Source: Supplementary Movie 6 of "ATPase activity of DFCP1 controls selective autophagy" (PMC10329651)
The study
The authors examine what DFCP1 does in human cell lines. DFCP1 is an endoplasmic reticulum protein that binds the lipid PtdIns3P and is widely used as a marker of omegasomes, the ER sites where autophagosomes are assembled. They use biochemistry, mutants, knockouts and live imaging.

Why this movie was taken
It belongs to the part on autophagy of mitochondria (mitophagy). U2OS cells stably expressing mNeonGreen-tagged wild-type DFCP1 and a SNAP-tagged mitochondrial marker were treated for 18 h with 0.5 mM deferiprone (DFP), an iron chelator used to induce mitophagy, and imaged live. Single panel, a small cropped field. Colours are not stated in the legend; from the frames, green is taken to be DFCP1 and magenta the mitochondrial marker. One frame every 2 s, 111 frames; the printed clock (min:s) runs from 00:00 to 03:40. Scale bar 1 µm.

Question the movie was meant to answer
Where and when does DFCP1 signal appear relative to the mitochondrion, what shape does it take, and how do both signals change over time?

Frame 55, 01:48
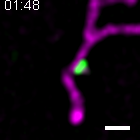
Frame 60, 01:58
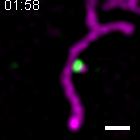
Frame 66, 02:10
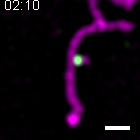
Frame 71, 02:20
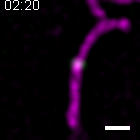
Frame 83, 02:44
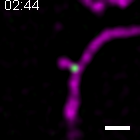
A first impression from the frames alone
DFCP1 contracts from a rod to a near resolution-limited spot while staying at the bud neck. Seen: DFCP1 goes from a rod of about 0.7 µm (01:48) to an oval (01:58) to a compact spot of about 0.35 µm (02:30–02:44), still bright and always between bud and parent. The spot has a similar size after the bud swings to the other flank, so viewing angle alone is a poor explanation. Known: the notes cite work on omegasome constriction that needs DFCP1 ATPase activity. Inference: the collar tightens around a mitochondrial neck, and either DFCP1 density rises or DFCP1 is shed as the perimeter shrinks. The movie could tell these apart.

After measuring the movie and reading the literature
DFCP1 collar shrinks at a mitochondrial bud neck
As a piece of mitochondrion buds out through a collar of the autophagy protein DFCP1, the collar shrinks to a dot at the bud's neck and loses signal as it shrinks; the source paper already reports the shrinking.

Two tests that the mechanism needs could not be run: volumetric or undeconvolved imaging, and mitophagy movies of ATPase mutants. What follows is what one focal plane of processed video can show.

The contraction is real in this event. Fitting the DFCP1 object in each frame as a blurred rod, ignoring clipped pixels, its length falls from about 0.7 µm at 01:36-01:40 to 0.30 µm at 01:58 and 0.22 µm at 02:10; by 02:30-02:44 it is resolution-limited. It lies between bud and parent wherever that can be read.

Two parts of the description need correcting. From 02:12 to 02:26 there is no compact spot, only a dim patch while bud and parent overlap. The rest of the mitochondrion stays sharp, so the collar probably left the focal plane. And 'still bright' reflects a clipped display: total signal falls from 42k to 22k at 02:10 and 10k at 02:44, then fades away.

This answers the reader's choice between compaction and shedding, for this event: about 1.3-fold early compaction, then loss roughly in step with inferred perimeter. The numbers assume a ring and come from deconvolved data. Simple turning of a circular ring fails, because it keeps its long axis and its signal; an elongated ring rounding up may explain part of the early shortening.

Shrinkage is seen in all five other movies, and total falls with size in 9 of 9 tracked events, five wild type and four mutant. Two of these are mitophagy, and both end at a bud neck. The exact relation between total and size varies widely (exponents 0.54-2.18), so the 'constant per perimeter' pattern is not general. Mutant collars also shrink in the example movies, so these movies do not show that ATPase activity closes this collar. The paper's population data show slower constriction in starvation, clearly for K193A, and for T189A in one of two systems.

The source paper already contains the finding. It says fragments pass through the ring and that autophagosomes are released after omegasome constriction; it prints this event in Supplementary Fig. S10a, the second in Fig. 5e, and a model in Fig. 6. Diameter curves are given for starvation. The only thing I did not find there is DFCP1 amount against collar size, a small and non-uniform extension. One practical point: S10a panel times appear to be half the movie clock.

Verdict: a sound observation, already reported, of low interest.

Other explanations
1) Ring of fixed size turning edge-on (about 5%): a circular ring keeps its diameter as long axis from every angle, and the total would not fall to a quarter. An elongated ring rounding or rotating could give part of the early shortening, as Movie 5 f15-21 suggests; not excluded for f51-57. 2) Defocus: explains f67-74, not f51-66 or f76-83, because defocus widens objects and these narrow. Slow drift could still add to the late dimming (f84-89). 3) Compaction with constant DFCP1: rejected as sole account; total falls 48% by f66 and about 75% by f83. 4) Bleaching: does not explain shrinkage; green rose until f50 and a new spot in the same field brightens f93-111 (2.6k to 15k). It may add a little to the loss. 5) Clipping and deconvolution: clipping lowers the early totals, which makes the measured loss conservative; deconvolution makes the exponents and the 1.3-fold figure unreliable.

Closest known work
Nearest is the source, PMC10329651 (opened): same event, same contraction, stated and printed. Left as new: only the DFCP1 amount against size. PMC10761139 (opened): the same group's summary; omegasome gradually constricts to one or two ZFYVE1/DFCP1 dots as the phagophore extrudes. PMC9562894 (opened at passages): omegasomes grow, shrink and disappear; it suggests the phagophore closes before the omegasome collapses, whereas here mitochondrial signal still reaches across the shrunken collar. PMC6739445 (opened at passages): DFCP1 and LC3 engulf mitochondrial fragments in ivermectin mitophagy; no neck-collar measurement in those passages.

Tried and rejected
Measurements against the reading: (a) shrink-versus-grow excess of DFCP1 at matched size, 1.2-1.6-fold here, about 1.1-2.2 in Movie 1 and Movie 2 WT by long axis, but near or below 1 in several bins when matched on sqrt(long x short), 0.78-1.34 in T189A, and 0.26-1.23 in Movie 4 WT; not claimed. (b) Exponents differ widely between events; K193A in Movie 2 loses total only in step with long axis (x0.58 vs x0.59). (c) Both mutants contract in these example movies, and T189A constriction is not significantly longer in S4k. (d) f67-74 show no compact spot. (e) A narrowed mitochondrial neck could not be shown: only a shallow magenta dip at the collar (R about 80-124). (f) Movie 3 tracking failed twice.

